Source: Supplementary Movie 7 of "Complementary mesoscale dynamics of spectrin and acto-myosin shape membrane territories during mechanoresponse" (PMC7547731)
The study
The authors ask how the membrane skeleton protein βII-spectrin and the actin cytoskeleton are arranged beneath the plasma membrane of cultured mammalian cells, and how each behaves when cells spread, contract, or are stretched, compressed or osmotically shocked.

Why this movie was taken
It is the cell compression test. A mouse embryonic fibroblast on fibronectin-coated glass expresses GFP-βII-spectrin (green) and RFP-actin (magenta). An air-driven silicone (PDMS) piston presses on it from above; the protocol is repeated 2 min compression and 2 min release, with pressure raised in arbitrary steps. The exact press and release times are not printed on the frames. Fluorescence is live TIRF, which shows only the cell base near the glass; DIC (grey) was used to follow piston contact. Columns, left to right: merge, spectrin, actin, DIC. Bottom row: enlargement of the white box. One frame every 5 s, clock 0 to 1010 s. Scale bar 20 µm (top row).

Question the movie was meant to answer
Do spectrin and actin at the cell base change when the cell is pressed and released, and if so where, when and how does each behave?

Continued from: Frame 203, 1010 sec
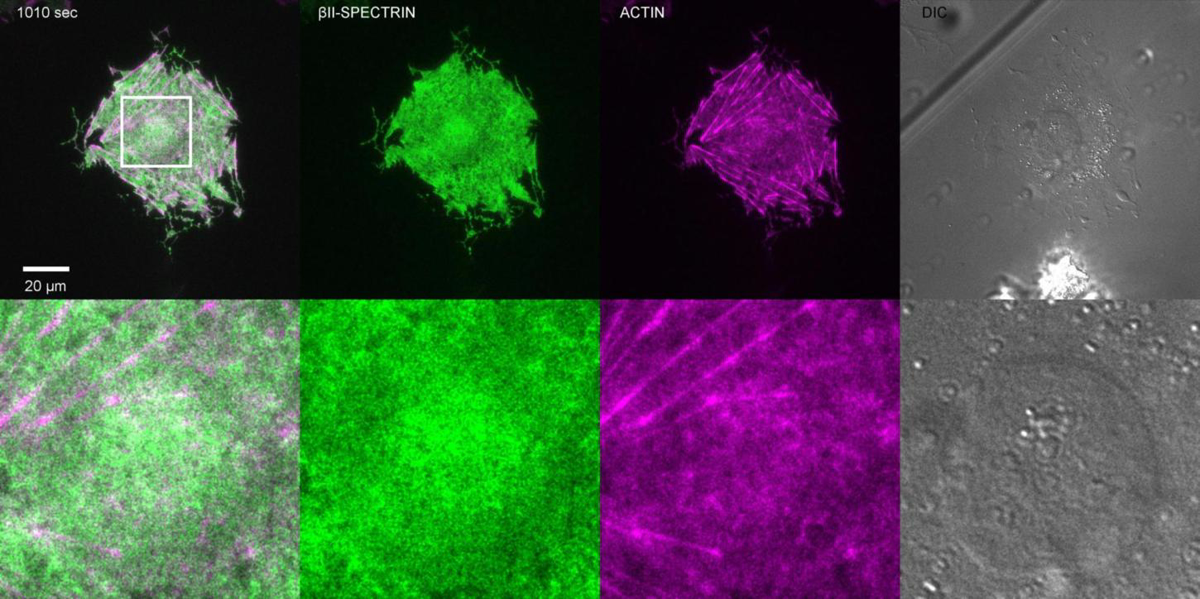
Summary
This fibroblast's base combines anchored actin stress fibres with a spectrin mesh that fills the membrane between them, densest under the nucleus (0 s). The piston appears to act mainly through the nucleus. Presses began near 80, 240, 400, 565, 725 and 885 s and ended near 160, 320, 480, 645, 805 and 965 s. The first changed little, only stepping spectrin under the nucleus up about 5% and back down. From the second, spectrin there brightened into a disc within 5 s, which then shrank by 12–31% under load. From press three a spectrin-poor ring formed around it; from press four it was traced within 5 s, then deepened for about 30–40 s. Actin puncta appeared about 15–20 s after loading and built clumps or a belt around the nuclear edge. On release, the disc contracted within 5 s. The ring and most actin clumps cleared in about 15 s, the last in up to 30 s. By 1010 s the networks were mixed again, but the cell margin had retracted. Cortex squeezed toward or lifted from the glass probably explains the fastest changes; actin turnover, spectrin displacement and mesh relaxation probably explain the slower ones.

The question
Yes: both proteins change, mainly around and beneath the nucleus, and reversibly there. Spectrin responds first, concentrating centrally and thinning around the nuclear edge (405, 565, 725, 885 s). Actin later fills that gap while spectrin stays low (465, 600, 790, 960 s). After release, spectrin begins recovering while actin clumps persist (480, 645, 805, 965 s), then both re-blend (495–505, 660, 820, 980–1010 s). The movie answers where and when clearly, but how only partly. Spectrin falling while actin rises in the gap rules out membrane height as the only cause, but TIRF cannot fully separate height from protein amount. Display saturation hides disc density, DIC sometimes lags the fluorescence by a frame, pressure is not given, and this is one cell. Each press and release lasts about 80 s on the clock, not the stated 2 min, so the absolute times may need rescaling. Actin assembly is not distinguished from bunching.

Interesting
1. The early ring dims in both proteins, by about 10, 15 and 25% at 565, 725 and 885 s, and actin returns without spectrin. Cortex may lift at the nuclear edge, then settle back with a different composition. Membrane curvature could keep spectrin out, since βII-spectrin prefers flat membrane in other cells [PMC12699370]. I am fairly sure of the sequence, less of the cause. A membrane dye and membrane height measured by interference microscopy would test it.

2. The first actin puncta keep a delay of about 15–20 s, yet the gap half fills in about 30 s in press four, 45 s in press five and 55 s in press six. Actin may start on a triggered programme, perhaps calcium-dependent as in other mechanically stressed cells [PMC5140269], then spread inward at a limited rate across a wider or more lifted gap. Confidence is moderate, because pressure and press number rise together. Repeating one fixed pressure would separate them; calcium imaging and chelation, and INF2 or Arp2/3 inhibition, would test the trigger.

3. The basal footprint shrinks by roughly 15–20% by about 800 s, leaving notches and thin tethers, then partly re-spreads in press six and ends 10–15% below the start, although the main bundles stay anchored. Much of the loss falls within presses two to four. Repeated loading may raise contractility or weaken edge adhesions. Confidence is low, since spontaneous retraction, focus or phototoxicity could contribute. Unpressed, equally illuminated controls, traction-force microscopy and myosin inhibition would help.

